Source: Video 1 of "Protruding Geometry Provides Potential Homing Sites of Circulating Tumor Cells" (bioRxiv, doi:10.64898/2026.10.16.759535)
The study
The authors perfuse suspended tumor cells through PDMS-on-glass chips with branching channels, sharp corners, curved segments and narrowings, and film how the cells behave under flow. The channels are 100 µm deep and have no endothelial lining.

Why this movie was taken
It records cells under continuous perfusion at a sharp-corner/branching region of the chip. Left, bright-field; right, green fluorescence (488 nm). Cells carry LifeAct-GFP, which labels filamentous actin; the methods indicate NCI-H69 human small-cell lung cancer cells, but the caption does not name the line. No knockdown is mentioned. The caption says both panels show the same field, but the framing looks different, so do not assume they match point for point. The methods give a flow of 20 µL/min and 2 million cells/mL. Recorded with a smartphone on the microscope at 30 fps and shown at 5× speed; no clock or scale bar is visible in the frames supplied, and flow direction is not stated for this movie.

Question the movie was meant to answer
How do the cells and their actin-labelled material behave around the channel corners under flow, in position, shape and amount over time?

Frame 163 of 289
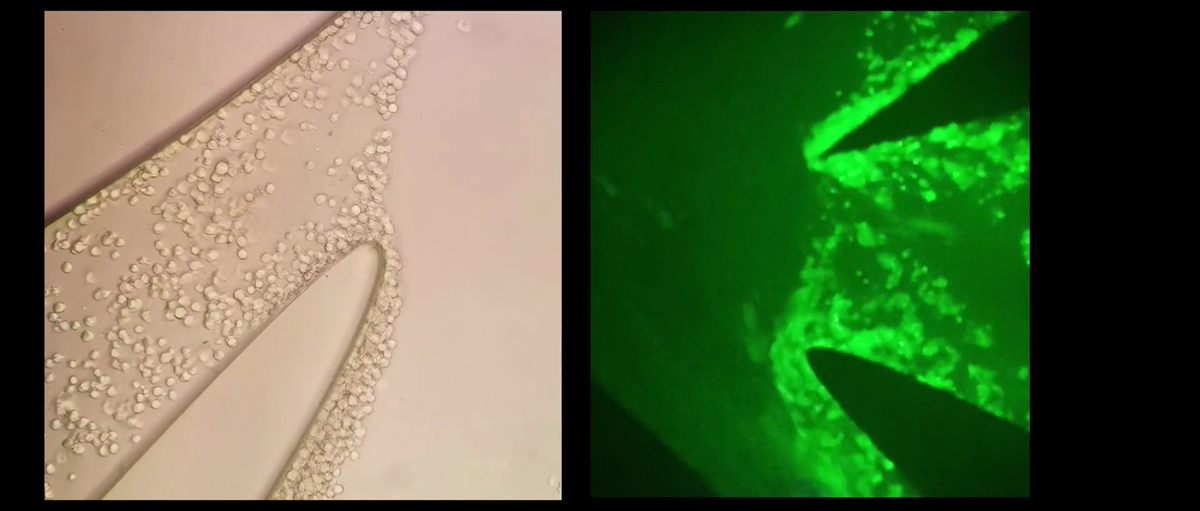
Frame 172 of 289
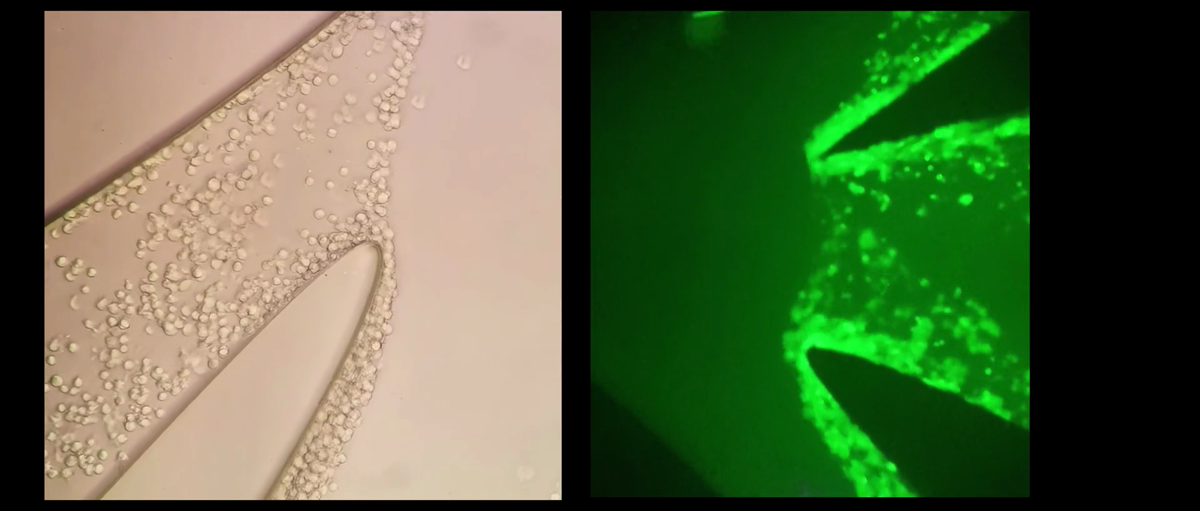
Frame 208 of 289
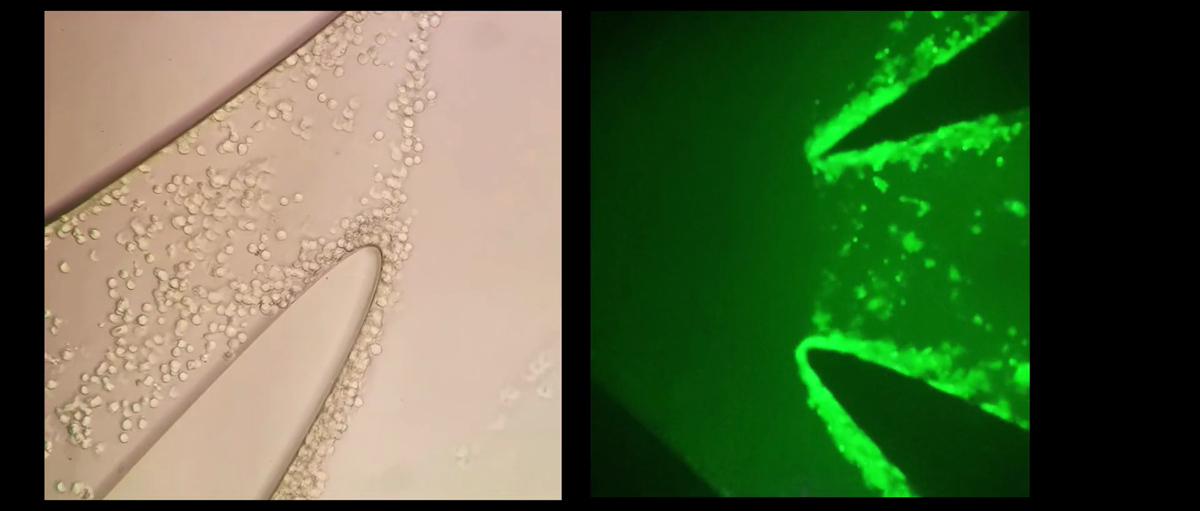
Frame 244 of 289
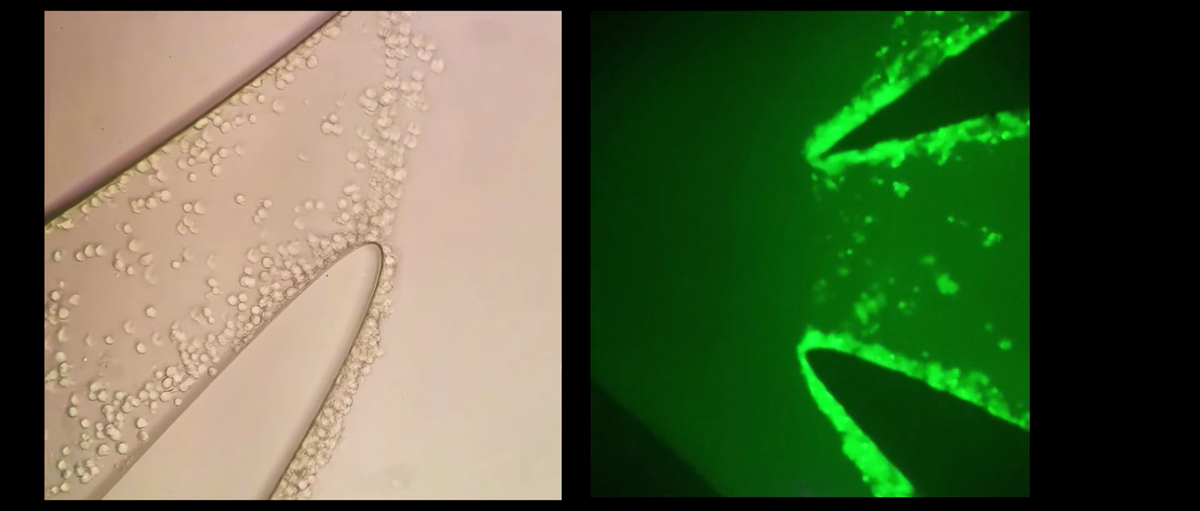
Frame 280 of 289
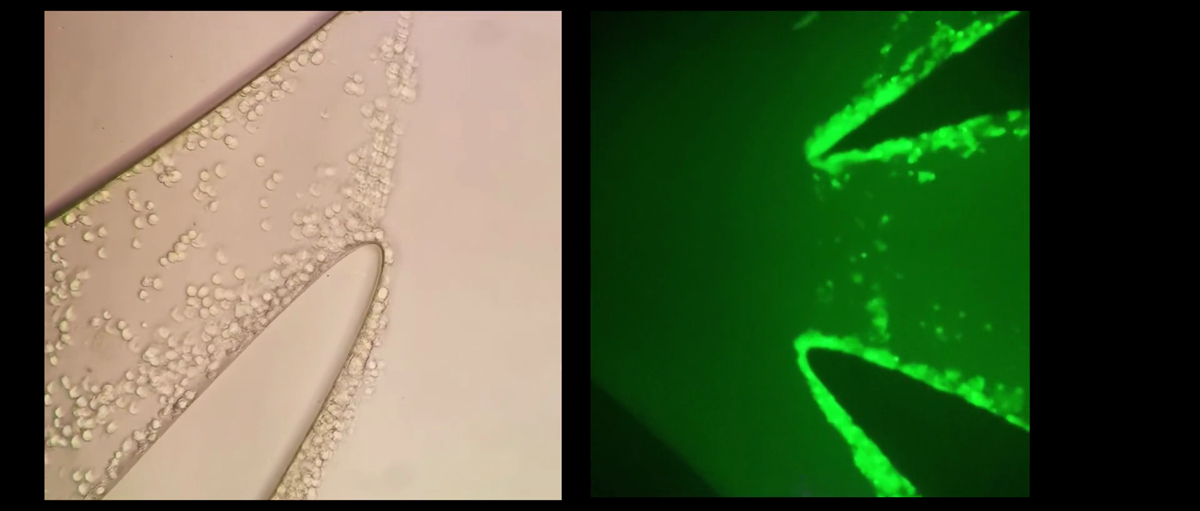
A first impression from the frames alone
Spaced cells hang across the passage opening as a curtain between the two tips. Seen: after the 160-163 burst, a ragged line of cells reaches from the less coated tip toward the coated tip. Most cells stay downstream of a line joining the tips. The opening stays sparsely occupied to frame 289, with neighbours roughly keeping their order across dark gaps, while clusters streak through the adjacent lumen (172, 190, 206, 223). By 264-289 the remaining beads form a curved arc from the less coated wall toward the coated tip. Known: unattached cells at different depths should disperse under flow. Inference: an unlabelled, deformable material (extracellular matrix, DNA, mucin, membrane strands or a thin cell-derived sheet) may span the opening, anchored at both tips and carrying cells. Near-stagnant flow or independent sticking to floor or ceiling could also hold them.

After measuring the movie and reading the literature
Cell curtain lingers at a side-channel mouth
Tumour cells form a loose line across the mouth of a side channel and stay there for many seconds while a nearby clump rushes past; they may be weakly linked, perhaps by the stretchy network the authors propose for this corner, but slow water at the mouth could hold them just as well.

The tests that would decide this could not be run: depth of the cells, tracer beads in the gaps, and a stain or enzyme. The line of cells is seen; what holds it is untested.

When tumour cells flood this branched chip, some stay across the mouth of a side passage between two wedge tips. In the GFP panel, 13 tracks run from frame 225 to at least 285, and 12 of these creep downstream. Tracked spots near the mouth fall from 24 at frame 190 to 13 at 222 and 6 at 289, so it is a thinning line and not a fixed curtain. The bright-field panel, probably a separate recording, shows a denser line from its one visible tip, formed at 146-148 and lasting to the end.

Some measurements favour a mechanical link. One clump rounds the less coated tip at about 65-70 px per frame by eye, while median mouth cells move under 1 px. Of 23 moving tracks, 18 speed up downstream although the passage widens, where simple through-flow should slow (inference). After the pulse at 204-208, 10 of 11 mouth cells drift back while 11 of 13 downstream cells go forward. In bright field, arriving cells lie 5-24 px outside the line and slide along it.

Others go against it. That opposite return is clear in only 1 of 4 windows: partial at 167-171 (8 of 13), absent at 194-197 (9 of 22), and at 175-179 downstream cells reverse as well (15 of 28). In the clear window, the mouth cell nearest the coated tip went forward, as in an eddy. Five of 23 tracks slow, and speed falls again far downstream in two epochs. Slow cells also lie outside the bright-field line, so the fluid there may be nearly still.

The authors already propose a viscoelastic, polymer-like network here, citing this video, and Fig 3A arrows point at this region. They do not describe the line across the opening and show no tracer in the gaps. The nearest parallel I opened is bacterial flocs bridging micropillars as stretchable streamers, where embedded tracers did establish the material. Video 3 shows no bridge in the frames viewed but is not a clean control.

My reading: a weakly linked, creeping cell layer in slow flow, about 45%; stagnation or an eddy alone, about 40%. An unlabelled spanning material, a subset of the first, is 20%. What is new beyond the preprint is description, not mechanism.

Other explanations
1. Near-stagnant flow at the mouth of a poorly draining passage, with a slow eddy: about 40%. For: two bright-field cells outside the line drift only about 2-3 px/frame in 168-178 and one less in 192-200 (by eye); a batch settles slowly over 236-248; in 209-220 the mouth cell nearest the coated tip goes forward while 10 others go back and toward the less coated tip, as an eddy could do; general reversal after the 175 pulse; simulated slow branches elsewhere in the chip (Fig 5A). Against: 18 of 23 tracks speed up in a widening passage. Flow in the gaps was never measured.
2. Independent rolling or sticking on floor or ceiling: about 12%. For: slow creep, no z data. Against: 10 of 11 mouth cells return together in one window. Apparent cell size, a weak depth proxy, gave no consistent relation to motion.
3. Imaging or editing artefact: about 3% for the line itself. The bright-field jump at 204-205 (about 19 px) may be a cut and was not used.
Cell-cell adhesion without matrix is part of the best explanation and is not separated from a matrix; dim cells in the GFP gaps cannot be excluded.

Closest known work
Source preprint 10.64898/2026.10.16.759535 (opened) is nearest: same movie, same kind of explanation. What is left as new is descriptive only: the line across the opening, its thinning, and the counts of return after pulses.
PMC4538384 (opened, passages): bacterial flocs stick to micropillars, stretch in under a second and bridge two pillars, with recoverable strain measured by embedded beads. Same: creeping flow, bridging, stretch and recovery. Differs: bacterial biomass, material established with tracers.
Not opened, abstracts only: PMC10710452 (DNA in bacterial streamers), PMC4980593 (particle arches and bacterial streamers at microfilters), PMC12376581 (tumour cells shedding fragments at capillary bifurcations). Searches for tumour-cell or DNA bridges under flow gave no match; a limited search.

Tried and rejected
Recoil as a general response: not supported, clear in 1 of 4 windows. Affine-residual test of sheet-like motion: residuals about a third to two thirds of displacement for mouth cells, and smooth flow would also be affine, so not discriminating. Apparent cell size as depth proxy: inconsistent. Bright-field wall reference by window correlation: contained moving cells, dropped. Pairwise velocity correlation and neighbour-order statistics: output cut off, not used, so the first reader's neighbour-order claim rests on viewing only. Bright-field line-edge map: contaminated by a floating cell in rows 60-80, and visible cells at frame 200 were missed, so distances are approximate. My first version misstated the mouth count at frame 190 as 26 (it is 24) and counted three pulses; four windows were measured.

